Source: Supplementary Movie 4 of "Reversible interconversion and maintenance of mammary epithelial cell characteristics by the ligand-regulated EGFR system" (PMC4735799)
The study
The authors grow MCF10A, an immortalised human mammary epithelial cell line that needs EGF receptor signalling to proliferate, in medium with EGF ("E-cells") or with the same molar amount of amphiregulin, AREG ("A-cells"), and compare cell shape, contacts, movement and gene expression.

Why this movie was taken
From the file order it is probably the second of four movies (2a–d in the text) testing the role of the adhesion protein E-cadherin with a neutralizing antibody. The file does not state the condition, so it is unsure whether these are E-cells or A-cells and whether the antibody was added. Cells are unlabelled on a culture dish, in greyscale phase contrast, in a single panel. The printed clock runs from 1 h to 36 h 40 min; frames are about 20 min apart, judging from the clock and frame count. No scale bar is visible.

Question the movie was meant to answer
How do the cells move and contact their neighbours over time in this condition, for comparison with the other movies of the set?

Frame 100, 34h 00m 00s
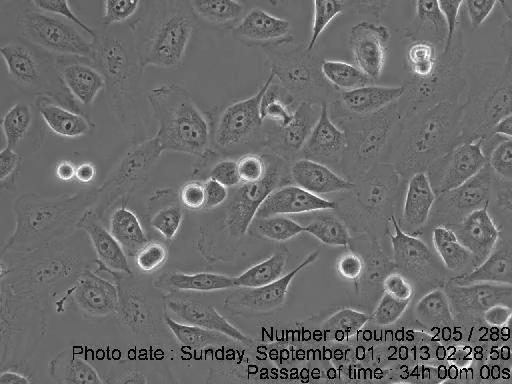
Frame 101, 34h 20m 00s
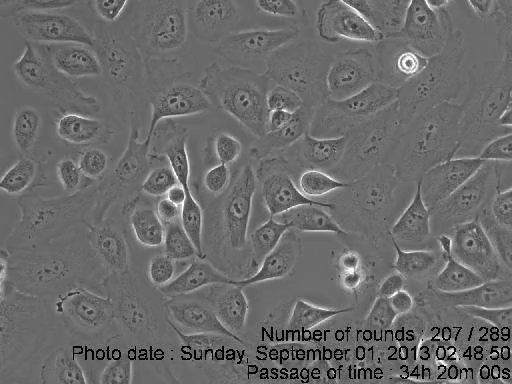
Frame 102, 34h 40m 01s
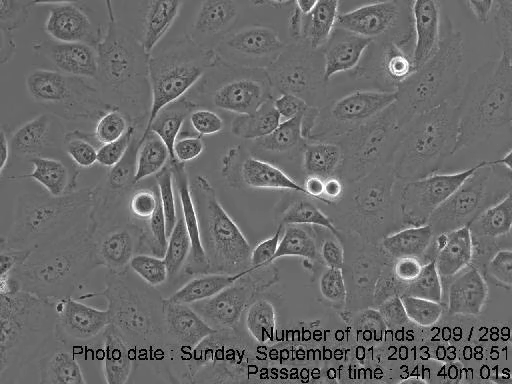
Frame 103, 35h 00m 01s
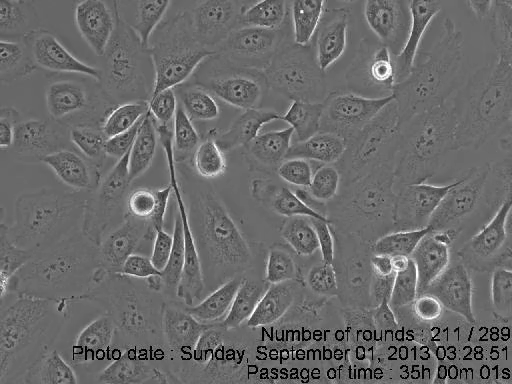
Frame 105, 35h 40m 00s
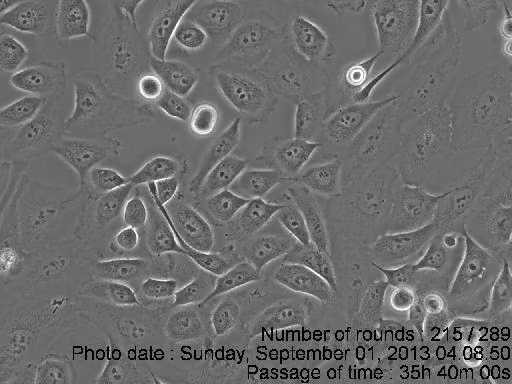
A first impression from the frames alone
One daughter stays round for at least 2 h 40 while a crawling cell carries it. The two-lobed body of 34 h becomes a small ringed sphere that is still round at 36 h 40, while most daughters here respread within 20 to 40 min. It shifts together with a tapered cell seen on one side, then both sides, then below, so it seems physically attached. Its fate is unexplained: failed re-adhesion, a damaged or aneuploid daughter, early entosis (mitotic rounding can trigger this in other epithelial cells), or death. The asymmetry between sisters is the unusual part, since they share a recent history and the same medium.

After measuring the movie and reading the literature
A newborn cell rides on another cell
After one breast cell divides, one daughter stays a ball for at least two hours and forty minutes and moves along with a flat cell beneath it, probably its sister; in five of eight such divisions we followed, the ball later spread, but this one was still round when filming ended.

The observation holds; the fate does not follow from this movie. No z-stack, membrane label, death marker or later frame is available, so height, carrier identity and outcome are inferred.

At 33 h 40 a large mitotic sphere lies near the top of the field. Twenty minutes later it is two stacked lobes, and from 34 h 20 a smaller double-ringed sphere remains, with about half the mother's volume. It is still round at 36 h 40, having moved about 91 px together with a wedge-shaped cell that projects from under it. The background was still in the early frames; both later drift controls failed, and only the eye says that nearby flat nuclei stayed put.

The simplest account is a tilted division: the lower daughter spreads, and the upper one lies on it with no dish to spread on. The flat wing appears straight after cleavage and no other flattened sister was found. Against this, a faint outline of a large flat cell surrounds the body at frame 101, and in movie s7 a comparable body lies beside or over a neighbour's nucleus. I put the sister at 0.7.

I traced eight divisions with a ringed daughter that stays up: four in this movie, two in s4, two in s7. Five later spread, three (including this one) are unresolved at the last frame, and none was seen to die. The best parallel is at frames 23-31 here: a daughter carried for about 100 min, then spread. Shorter ones are at 67-70 and 79-84. In s4 a pair overlap for about 5 h, but the upper cell loses its round halo within about an hour. So rounding beyond 2 h is one of eight, and clear carriage two of eight. The long delay could still mean damage.

A floating dead body is unlikely: one that really lands here drifts in and turns grainy. Entosis is not excluded. The antibody is not required if s4 is the control, as inferred; whether it changes the frequency is untested. Movie s6 showed none, in only seven candidates.

The source paper's Supplementary Fig. 7 plots speed and end-state fields only. Nearest is PMC7614879: in MCF10A, oncogenic Ras tilts spindles so that one daughter loses the dish and respreads late, with asymmetry resolving later; its control cells rarely did so. PMC10729819 reports spindle tilt in low-density MCF-10A. What is left as new is the duration and the carriage, in very few events. This is a new case of a known kind.

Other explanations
1. Floating dead body that landed: 0.03. Against: continuous sequence from mitotic sphere, frames 99-101. A comparison case in this movie drifts in at frames 12-13, lands on a cell and turns grainy; the focal body is smooth.
2. Carrier is an unrelated flat cell: 0.25. For: s7 102-108 and the faint outline at frame 101. Against: the wing appears straight after cleavage, and no other flattened sister was found.
3. Early entosis: 0.07. For: PMC5505699 reports mitotic entosis including one daughter invading the other; s4 frames 53-57 resemble a cell-in-cell. Against: full bright halo to frame 107; the s4 pair separate into side-by-side cells.
4. Damaged, aneuploid or dying daughter, as a cause of the long delay: 0.2. For: it is the longest-rounded of 8. Against: no blebbing or fragmentation; chromosomes not visible.
5. E-cadherin antibody is required: not supported, since 2 of 8 events are in s4, inferred (not stated) to be control IgG. A change in frequency is untested.

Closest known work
Nearest: PMC7614879 (opened), the same cell line. RasV12-ERK signalling tilts MCF10A spindles so that only one daughter keeps the substrate and respreads quickly; 37% of RasV12 divisions are asymmetric (area ratio at least 2), 97.5% of controls are not, asymmetries resolve in interphase, and MEK or ROCK inhibition restores symmetry. Same: the appearance and proposed mechanism. Left as new: one daughter still round at 2 h 40 and two cases of carriage, in cells with no oncogene described. Control daughters there lie side by side within 21 min of anaphase.
PMC10729819 (opened): low-density MCF-10A lacking adhesion show about 10 versus 4 degree spindle tilt and unequal daughters; no riding in passages read.
PMC4949487 (opened): focal adhesions set spindle tilt in HeLa and MDCK.
PMC5505699 (opened): mitotic entosis, including daughter into daughter, in 16HBE and MCF7.
Not opened, abstracts only: PMC5216124, PMC10104879.

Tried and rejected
Ring-template search over six movies: also picks up a landed dead body (from frame 12) and an undivided round cell in s4 (12-22), so its counts are not rates. Mitotic-sphere detector: 65, 33, 7 and 60 candidates in s5, s4, s6, s7, including interphase round cells; no frequency computed. Registration and nucleus-template drift controls failed in later frames. Further s7 ringed bodies (frames 52-56, 53-58, 69-71) are left out of the 8 because I did not trace origin or fate closely. Earlier reading of the s4 pair as long rounding withdrawn: halo lost by 53-54. Literature searches 17 and 37 gave nothing closer.

